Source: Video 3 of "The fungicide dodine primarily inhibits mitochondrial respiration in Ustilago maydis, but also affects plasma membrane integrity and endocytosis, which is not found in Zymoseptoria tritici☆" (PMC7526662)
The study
The authors use live-cell fluorescence imaging to ask how dodine affects the plasma membrane, actin patches and endocytosis in the corn smut fungus Ustilago maydis and the wheat pathogen Zymoseptoria tritici.

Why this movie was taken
It is part of the basic description of actin patches, the F-actin structures that assemble at sites of endocytic vesicle formation. It shows part of a Z. tritici cell expressing the fluorescent probe Lifeact, which binds only polymerized actin (F-actin); brighter signal means more F-actin. No dodine treatment is mentioned. Shown in greyscale, one panel, strongly magnified. The clock at lower right gives seconds and milliseconds, from 00.000 to 36.645, about 0.15 s per frame. Scale bar 1 µm.

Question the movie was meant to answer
How do individual actin patches behave over time, in their brightness, position and persistence?

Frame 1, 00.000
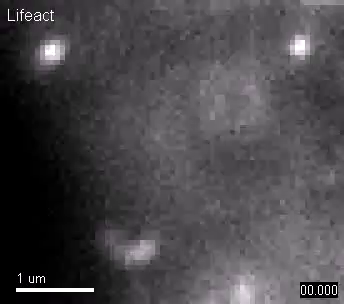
This Z. tritici cell is taking up plasma membrane by endocytosis, and the Lifeact spots mark sites where actin is polymerized for that work. In yeasts, where the process is best understood, coat proteins first gather cargo at the membrane. The Arp2/3 complex then nucleates a branched F-actin network that pushes the membrane inward against turgor. After scission, the vesicle carries its actin shell into the cytoplasm, where cofilin and partners take it apart and recycle the subunits. A patch should therefore brighten in place, perhaps move inward, and fade within seconds to tens of seconds, which sampling at about 0.15 s can resolve.

At time zero the cell already holds several F-actin assemblies at apparently different stages. Two compact, intense patches, each about 0.3 µm across and so close to the resolution limit, carry much polymer. One lies near the cell margin, where signal falls off to the dark exterior. A dimmer, elongated assembly further along that margin may be two neighbouring patches or one in motion, and another patch is partly in view. The diffuse haze is probably unbound probe plus out-of-focus actin. One frame cannot tell whether any patch is growing or disassembling; the stretch of margin between the patches is currently free of a distinct one.

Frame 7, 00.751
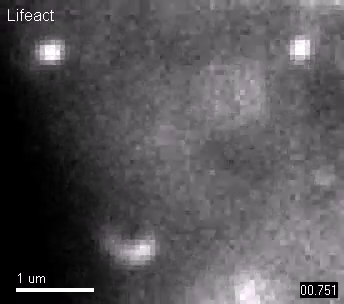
The F-actin patches hold their places over this three-quarters of a second, so none of the endocytic sites visibly completes or starts a cycle. Both compact patches stay intense and shift by no more than about a pixel, with no steady direction. Near the membrane, a steady patch fits an actin network still tethered to a coat, with filament assembly roughly balancing loss. A freed vesicle would be expected to wander or move inward, though 0.75 s is short for judging that.

The elongated assembly at the margin keeps its bent shape and brighter inner end throughout, which weakens the idea of one patch caught in motion and favours two adjacent, unequal sites. It looks somewhat brighter than at the start, but the surrounding haze rises too, so polymer gain is unproven. Deeper in the cell area, a faint spot recurs in the same place and is slightly clearer now; it may be a young patch beginning to gather F-actin, or an out-of-focus one.

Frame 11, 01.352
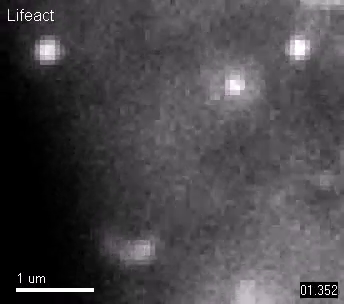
A compact F-actin focus now stands out inside a diffuse cloud of Lifeact signal near one of the intense patches. The cloud, roughly 0.7 µm across, persisted without a distinct core through 01.202, and the focus appeared within the next 0.15 s. In yeasts, actin patches take several seconds to build their filament network, so this jump is probably too abrupt for assembly from nothing. More likely, an existing patch moved into the focal plane, perhaps on an internalized vesicle; very rapid local polymerization remains possible. Whether the focus persists will help to decide.

The elongated marginal assembly and the partly visible patch dim at the same moment, which could mean filament loss, but a slight focus shift could explain both the dimming and the new focus. The two compact patches remain bright and nearly stationary, so their F-actin is still maintained. The earlier faint spot has not strengthened, weakening the idea that it was a growing young patch.

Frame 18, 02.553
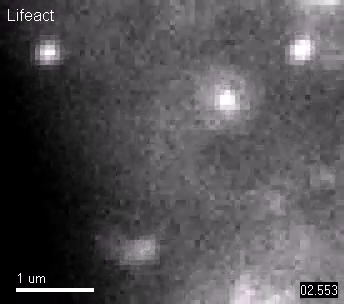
The actin patch that appeared at 01.352 has persisted and is mobile, as expected if its F-actin coats an endocytic vesicle already freed from the membrane. It moves about 0.3 µm away from the neighbouring intense patch by 02.403, then turns partly back. Both compact patches stay almost still, so stage drift cannot explain this. The reversal suggests a loosely constrained wander rather than steady transport, though a flexible tether to the membrane remains possible.

The patch's core dims sharply at 02.403 and recovers within 0.15 s while its halo persists. That is too quick for F-actin to be lost and rebuilt, so the patch is probably bobbing through the focal plane. The earlier "cloud" was therefore probably the same patch out of focus.

A second faint spot now emerges about 0.7 µm from the one seen at 00.751. It is absent up to 01.202, just detectable at 01.352-01.502 and steady to 02.553. It may be a new site starting to polymerize actin, but because it appears as the mobile patch sharpens and the haze drops, a small focus change could also have revealed it. The elongated marginal assembly stays dim but intact.

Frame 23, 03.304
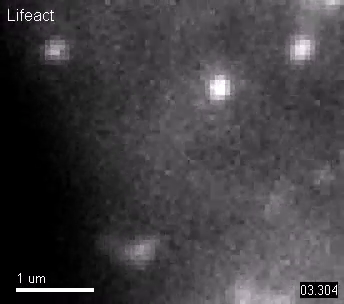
The patch nearest the cell margin begins to lose F-actin signal. It stays bright to about 02.6, then falls by roughly a third by 03.304, while the other compact patch loses only a few per cent, so a general drop in brightness does not explain it. Net filament disassembly fits, though a tilt out of focus could look the same. At 03.304 the patch lies about 0.1 µm further into the cell. In yeasts, inward movement of the vesicle with its actin shell accompanies the actin peak, but this patch had already wavered by a similar distance while bright, so one such step is not evidence of internalization.

The mobile patch keeps its F-actin while travelling about 0.2 µm in 0.75 s, with little change in its distance from the compact neighbour. Its halo persists to 03.004 and is nearly gone at 03.304, leaving a compact, bright core. That fits a patch settling into the focal plane, although a separate diffuse F-actin cloud dispersing is possible.

The elongated assembly remains dim and shows no clear turnover.

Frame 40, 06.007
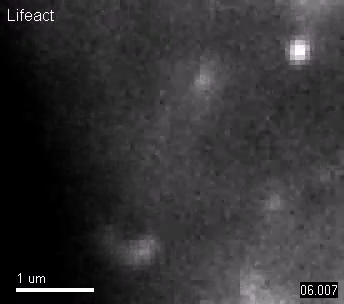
Two actin patches lose most of their F-actin signal while a third keeps its own, so these sites run on independent clocks. The patch nearest the cell margin fades stepwise, is barely visible at 05.407 and is gone by 06.007. A decline over two seconds or more, without obvious blurring, fits cofilin-type disassembly better than a brief bob out of focus. It wavers by only about 0.15 µm with no net inward path.

The mobile patch stays bright to about 4.2 s, then fades to a faint smear by 06.007, ending about 0.25 µm closer to the margin. Its halo returns as the core dims, so leaving the focal plane may contribute alongside filament loss; reappearance would distinguish them. The remaining compact patch stays intense and nearly stationary, which argues against bleaching or a general focus shift.

The spot that emerged at about 1.4 s becomes clearly visible, roughly doubling in signal by 4.5 s without moving, then holds while the haze falls. It is probably a young site gathering F-actin. The fainter spot beside it, present since the start, does not grow, and the elongated assembly persists.

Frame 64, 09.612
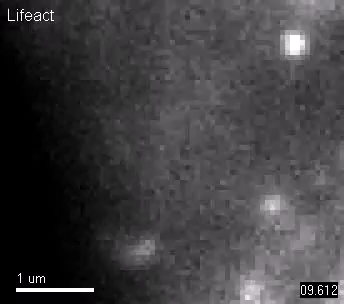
The cell finishes clearing one actin patch while another builds up, so F-actin assembly and loss run side by side. The mobile patch loses its core by 07.209, lingers as a weak, shifting smear until about 8.7 s, and is gone by 09.612. Because the bright core never returns, net filament disassembly is now likelier than a brief bob out of focus, although the broad smear suggests that defocus contributed.

The young site further from the visible edge roughly doubles its signal in place over about 3.6 s, as expected for branched actin accumulating at a fixed endocytic site. A companion movie of this fungus shows F-actin mainly at the cell periphery, so this patch is probably on the cell surface facing the lens or its opposite, not deep in the cytoplasm. Inward travel there would look like blurring rather than sideways movement. Slow entry into focus remains possible.

The intense compact patch keeps its F-actin beyond 9 s. It creeps slightly, then steps about 0.1 µm between 09.011 and 09.612 while the young patch stays put. This excludes stage drift, but one step does not establish vesicle release.

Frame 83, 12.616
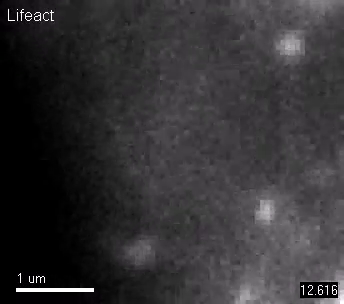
The long-lived compact patch starts to lose its F-actin while the younger one nears its plateau. Rising haze hides the loss at first, but the core is no longer saturated by 11.414. At 12.616, with haze back at its level of about 9.2 s, the patch carries only about half the signal it had then. In the same period its frame-to-frame movement becomes about three times larger than before 9 s, although it still wavers around one place with no clear path. A loosening, disassembling actin network fits. In yeasts, irregular movement as patch actin declines is taken as a sign of a freed vesicle (PMC6908435), but these excursions of about 0.1 µm are too small to show release. Its lifetime in view already exceeds 12 s.

The younger patch still gains a little, reaching its brightest at about 12.2 s partly with the haze. It holds position until about 10.5 s, moves about 0.1 µm toward the cell margin by 11.7 s, then stops. The elongated assembly stays put meanwhile, so this is not stage drift; so short a move could be a site flexing on its tether. Between 12.165 and 12.616 everything dims together, which is largely frame-wide.

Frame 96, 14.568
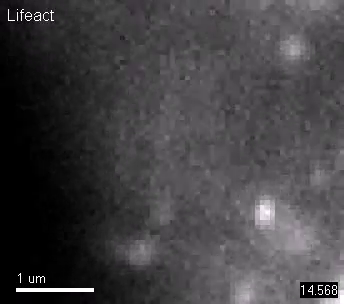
The two compact patches that looked about equal at 12.616 now part ways, supporting local control of actin turnover. The patch closer to the elongated marginal assembly brightens in place, most clearly between 13.216 and 13.967, and stays high. That fits filament assembly outpacing loss at an anchored site. The farther patch holds its signal to about 13.5 s, then dims by roughly a quarter and goes on wavering by about 0.1 µm, so the disassembly that had begun before 12.616 continues. These opposite changes exclude a uniform brightness shift.

Just inward of the elongated assembly, a weak new spot becomes detectable from about 14.1-14.4 s. It may be a site beginning to gather F-actin, but it is still close to the background.

Beside the brightening patch, diffuse Lifeact signal persists from 12.916 and is strongest at 14.568, about 0.5 µm away and without a sharp core. By analogy with the earlier cloud, it may be another patch out of focus, though loose new F-actin is possible. The elongated assembly persists without clear turnover.

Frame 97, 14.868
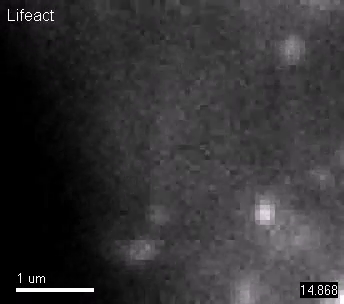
No endocytic site visibly starts or finishes a cycle in these 0.3 s. The intense patch nearer the elongated marginal assembly keeps its F-actin and position, so its network is still anchored and maintained. The farther patch also stays in place, slightly dimmer and more diffuse. Because the haze, including that at the cell margin, falls in the same interval, this adds little to the case for its disassembly.

The diffuse Lifeact signal beside the intense patch weakens and becomes patchier without gaining a core. It has therefore not repeated the earlier sequence in which a cloud sharpened into a mobile patch, and it remains either an out-of-focus patch or loose F-actin.

The elongated assembly dims slightly but persists, with a weak spot just inward of it that was already present at 14.568. That spot looks a little rounder now, but the change is too small and brief to count as new actin assembly.

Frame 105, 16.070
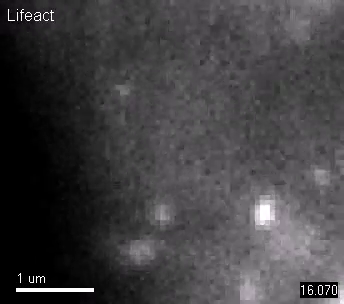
One actin patch now loses most of its F-actin while others gain, so the cell keeps replacing endocytic sites. The patch farther from the elongated marginal assembly dims from 15.319 and is a faint smear by 16.070, roughly 0.25 µm from its earlier place and farther from the intense patch. The haze rises at the end, so the loss is not frame-wide. This supports disassembly more firmly than before, perhaps on a vesicle that has come free, though the broad smear means it may also be leaving focus.

The weak spot just inward of the elongated assembly sharpens by 15.319, despite falling haze, and persists. My doubt at 14.868 now looks too cautious: it is probably a young patch gathering F-actin. A fainter spot appears near the previously empty margin from about 15.6 s, and may be another new site.

The intense patch stays anchored; its final brightening partly follows the haze. The cloud beside it still forms no core.

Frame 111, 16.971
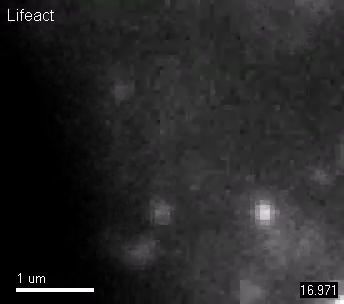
Between 16.671 and 16.971 the whole field loses signal, haze included, and this frame-wide change explains most of the dimming better than F-actin disassembling everywhere at once. The intense patch looks smaller and less bright by 16.971, yet it stays compact and in place, so its network is probably still anchored and maintained.

The faint spot at the previously empty margin stays put throughout and looks rounder and clearer at 16.520-16.671. That persistence makes noise unlikely and favours a young site with little F-actin, although its growth is unproven. The young patch inward of the elongated assembly also stays fixed and dims much less than the haze, so it is holding or slightly adding F-actin.

The smear left by the older fading patch keeps its weak signal to about 16.8 s and is no longer distinct at 16.971. The cell has therefore probably cleared that site, by disassembly, by loss of focus, or both; the frame-wide dimming alone would have left a trace. The cloud beside the intense patch remains patchy, without a lasting core.

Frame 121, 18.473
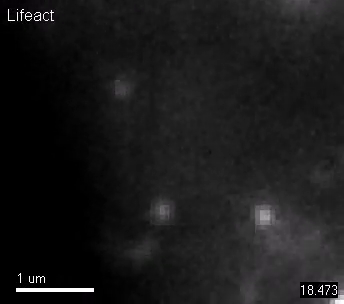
Two young endocytic sites are adding F-actin. The patch just inward of the elongated assembly and the spot at the once-empty margin both become rounder and clearer without leaving their places. Each gains roughly a fifth or more in signal while the haze falls by about a third, so a frame-wide change would have dimmed them. This strengthens the case for growth at the marginal site, which I called unproven at 16.971. Staying in place fits branched actin still tethered to a coat.

The intense patch loses about a quarter of its signal, but the persistent elongated assembly dims by nearly the same fraction. Its loss is therefore probably frame-wide, and its network appears maintained and anchored.

The older fading patch does not reappear. A different weak spot, about 1.7 µm from where that patch had been and in view since the start, flickers to 18.022 and is almost lost at 18.473 as the haze reaches its lowest level so far. Its position has not changed, so it may be a low-actin site that persists below clear detection. The cloud dims roughly with the haze.

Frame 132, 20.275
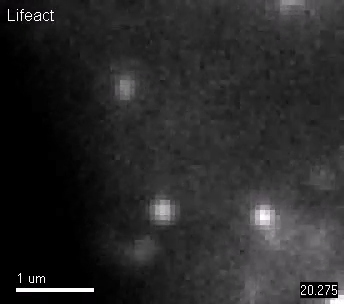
The patch just inward of the elongated assembly is now well into its actin-building phase. It roughly doubles its signal in place over 1.8 s and comes close to the intense patch by 20.275. The haze and most other patches also rise, but this patch gains about twice as much, in proportion, as its intense neighbour or the elongated assembly, so filament assembly probably outpaces loss at this anchored site. Its growth from a weak spot at about 14.4 s has taken nearly 6 s so far, a plausible pace for branched actin.

The young site near the margin also doubles its signal, from a lower start, and shifts only about 0.05 µm inward, too little to suggest release. The intense patch regains its bright core without moving and in step with the elongated assembly, as expected if its F-actin level is steady and the overall brightness has recovered. The weak spot present since the start returns with the haze in its old place. Another patch brightens at the edge of view, but entry and assembly cannot be separated there.

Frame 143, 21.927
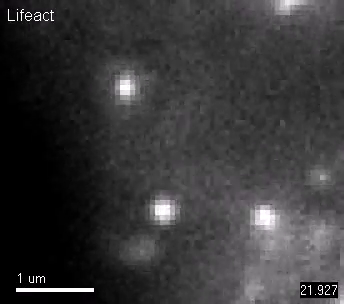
The site near the once-empty margin now enters strong F-actin assembly, catching up with its older neighbours. It rises slowly to about 21.0 s, then brightens steeply in place and by 21.927 has more than doubled, its gain far exceeding the rise in haze. Having first appeared as a faint spot at about 15.5 s, it has taken roughly 6 s to reach this level. That is compatible with Arp2/3-type branched growth at a tethered site, and its earlier slight inward shift has not continued.

The patch inward of the elongated assembly also brightens after 21.0 s without moving away, so it is probably still adding filaments. The intense patch gains too, but its near-saturated core and the rising haze hide how much is real assembly.

The weak spot present since the start, well away from the site of the older cleared patch, gathers into a small core by 21.627-21.927. It gains somewhat more than the haze, so a little F-actin may be assembling at this long-lived site, or it may be coming closer to focus. The elongated assembly stays diffuse, without clear turnover.

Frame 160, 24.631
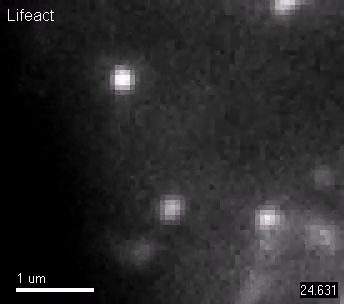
One endocytic site passes its F-actin peak while another is still building, and neither has clearly released a vesicle. Both hold still to about 23.3 s. The patch inward of the elongated assembly then steps just under 0.1 µm further inward by 23.729 and dims by about a quarter beyond 23.1 s, somewhat more than the haze or the elongated assembly. In yeasts, movement at or just after peak actin accompanies vesicle formation and early disassembly.

The patch near the once-empty margin shifts a similar distance by 24.180, mainly along the margin, and keeps brightening although the haze falls, so assembly still outpaces loss. The different directions exclude stage drift. The intense patch dims with little movement, roughly with the field.

A faint straggling band of Lifeact becomes distinct from the intense patch toward the partly visible patch, over roughly half a micrometre. It may be an actin cable: Lifeact also labels cables in this fungus (PMC5536155), and in Aspergillus cables often lie against patches (PMC12422587). The cloud beside the intense patch gains contrast, and the long-lived weak spot is clearest at about 23.1 s, then weakens.

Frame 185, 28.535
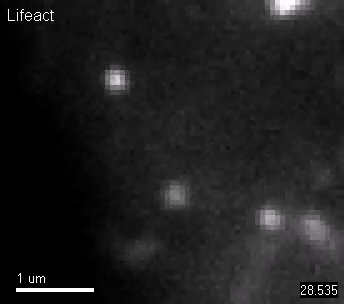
The patch inward of the elongated assembly breaks out of its anchored state. It steps back by just under 0.1 µm at about 25 s and then stays near its site, but from about 27.3 s its frame-to-frame steps grow roughly fourfold or more. It shifts about 0.13 µm along the margin by 27.784 and a similar distance inward by 28.535. The intense patch holds its place, which excludes stage drift. In Aspergillus, patches are static for about two thirds of their life and then wander before vanishing (PMC12422587), so this may be a vesicle coming free, although a flexing tether is possible. Its dimming mostly follows the falling haze, so disassembly is not yet evident.

The patch near the once-empty margin keeps its intense core to 27.784, then dims and shrinks by 28.535. The intense patch and the haze fall at the same time, so early filament loss is possible but not shown. Its creep of less than 0.1 µm towards the margin argues against inward release so far.

The cloud beside the intense patch condenses into a compact, oblique body despite falling haze, so it is more likely a patch assembling or entering focus than loose F-actin. The cable-like band persists, and the long-lived weak spot fades with the haze.

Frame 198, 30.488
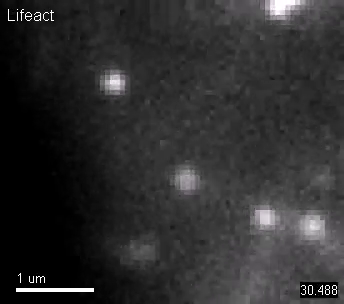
The patch inward of the elongated assembly makes its longest excursion so far, strengthening the case that its F-actin now rides on a freed vesicle. It moves about 0.25 µm away from the elongated assembly between 28.685 and 29.436, reaches about 0.5 µm from its original site by 29.887, then swings back and forth by about 0.15 µm. Its neighbours move much less, and repeated reversals suggest free wandering rather than directed transport. It stays compact, so its actin coat survives well over a second of such movement. Its signal rises less than the haze, however, so slow filament loss is likely.

The patch near the once-empty margin dips at 29.286 and then regains its 28.535 level. Since the haze grows by about 45% over this interval, the patch has probably lost F-actin, supporting early disassembly; it stays close to its place. The intense patch likewise fails to brighten with the field, though it shifts less than 0.1 µm.

Beside the intense patch, the oblique body becomes rounder and gains a bright core from 29.887, rising faster than the haze. It is now clearly a patch, by filament assembly or by settling into focus. The elongated assembly brightens with the haze, without clear turnover.

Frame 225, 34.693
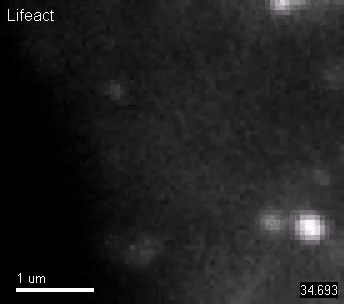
The cell now clears two endocytic sites that I watched assemble, while another gains F-actin. The patch inward of the elongated assembly loses about half its signal between 31.239 and 31.839, some 2 s after its long excursion. It is a faint, still wandering smear to about 33.0 s and no longer distinct by 33.5. That fits release followed by cofilin-type disassembly, although the blurring means it may also leave focus.

The patch near the once-empty margin jumps about 0.2 µm, mainly along the margin, between 31.239 and 31.689. It then fades more slowly, staying small until only a trace remains at 34.693, without clear inward travel. Both patches therefore became mobile late in lives of roughly 19 s.

The intense patch holds its signal to about 33.3 s and then dims clearly, having shifted about 0.1 µm, while its once-oblique neighbour brightens in place. Falling haze cannot explain that gain, so the neighbour is probably adding filaments, and the long-lived intense patch is probably disassembling. The elongated assembly persists, dimmer than before.

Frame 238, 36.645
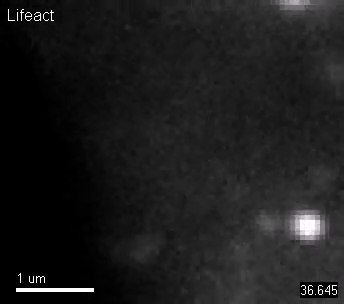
The cell finishes clearing the endocytic site near the once-empty margin, while the long-lived intense patch goes on losing F-actin. The marginal trace fades close to its place, with a last weak flicker at 35.594 and nothing distinct by 36.045, about 20 s after it first appeared. Filament disassembly, probably cofilin-driven, fits this better than inward transport.

The intense patch dims progressively to a soft remnant by 36.645, shifting less than 0.05 µm. Its neighbour, only 0.5 µm away, brightens slightly further as haze falls, so bleaching or a general focus shift cannot explain the loss. This strengthens the case for its disassembly, at a site in view for about 35 s since it first emerged near 01.4, although a local tilt out of focus remains possible. It fades without the wandering that preceded loss at the site inward of the elongated assembly. The neighbour's near-saturated core hides how much F-actin it is still adding.

The elongated assembly persists dimly. Across the movie, patches mostly gain F-actin at fixed sites on independent clocks, and several move more before they vanish; vesicle release itself is never certain.

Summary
This Z. tritici cell polymerizes F-actin in discrete patches at sites of endocytosis. In yeasts, Arp2/3-nucleated branched actin drives the membrane inward, then cofilin-type disassembly recycles it; the movie shows only the F-actin. A patch near the margin fades by 06.007. A mobile patch enters view at 01.352, wanders, and is gone by 09.612. The compact patch beside it, bright from the start, has lost about half its F-actin signal by 12.616 and is cleared by about 17 s. Another patch emerges near 01.4, is bright from about 12 s, holds for roughly 20 s and is a remnant at 36.645. Two patches nearer the margin emerge at about 14.4 and 15.5 s, are bright at 21.927, and vanish by about 33.5 and 36 s. From 24 s a diffuse cloud condenses into the patch that is brightest at the end.

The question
Largely answered for a few patches. The two nearer the margin, each lasting about 19-20 s, show the full sequence: a faint stationary spot, several seconds of brightening in place, a plateau, increasing movement, then loss. The clearest one moves by about 0.01 µm or less per frame while building and about 0.06 µm per frame from 27.3 s, when it wanders up to about 0.5 µm from its site and fades. That matches Aspergillus, where Lifeact patches are static for about two thirds of a 13-14 s life and then wander (PMC12422587). The second jumps about 0.2 µm at 31.5 s and fades. The long-lived intense patch instead fades almost in place. Neighbours mostly change independently.

The movie does not establish inward vesicle release. There is no membrane, coat or cargo marker. A companion movie places F-actin mainly at the cell periphery, so a patch seen away from the visible edge probably lies on a surface facing the lens or its opposite, where internalization would appear as blurring and cannot be separated from disassembly. Brightness also varies across the whole field, so small changes shared with the haze say little about turnover.

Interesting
First, two weak structures stay in place from 00.000 to 36.645 without clearing: the elongated marginal assembly, and a faint spot about 1.7 µm from the compact patch cleared by 17 s. They could be stalled sites, sites used repeatedly, or stable non-endocytic F-actin. Their persistence is clear, their nature unknown. Photobleaching recovery, with a coat marker such as Sla1 or clathrin, would test this.

Second, a cable-like band of Lifeact links the intense patch and a neighbour most clearly from about 23 to 28 s. In Aspergillus, cables often lie against patches. Here the identification is a guess from one blurred band; a tropomyosin marker would test it.

Third, lifetimes differ: about 20 s for the two nearer-margin patches, but about 35 s for the intense one. Cargo load or slow scission might prolong actin maintenance, and Lifeact itself competes with cofilin and may stabilize filaments. I am fairly sure of the difference, but not its cause. The two shorter-lived patches also start within about 1 s and vanish within about 3 s of each other, which with one pair is probably coincidence.

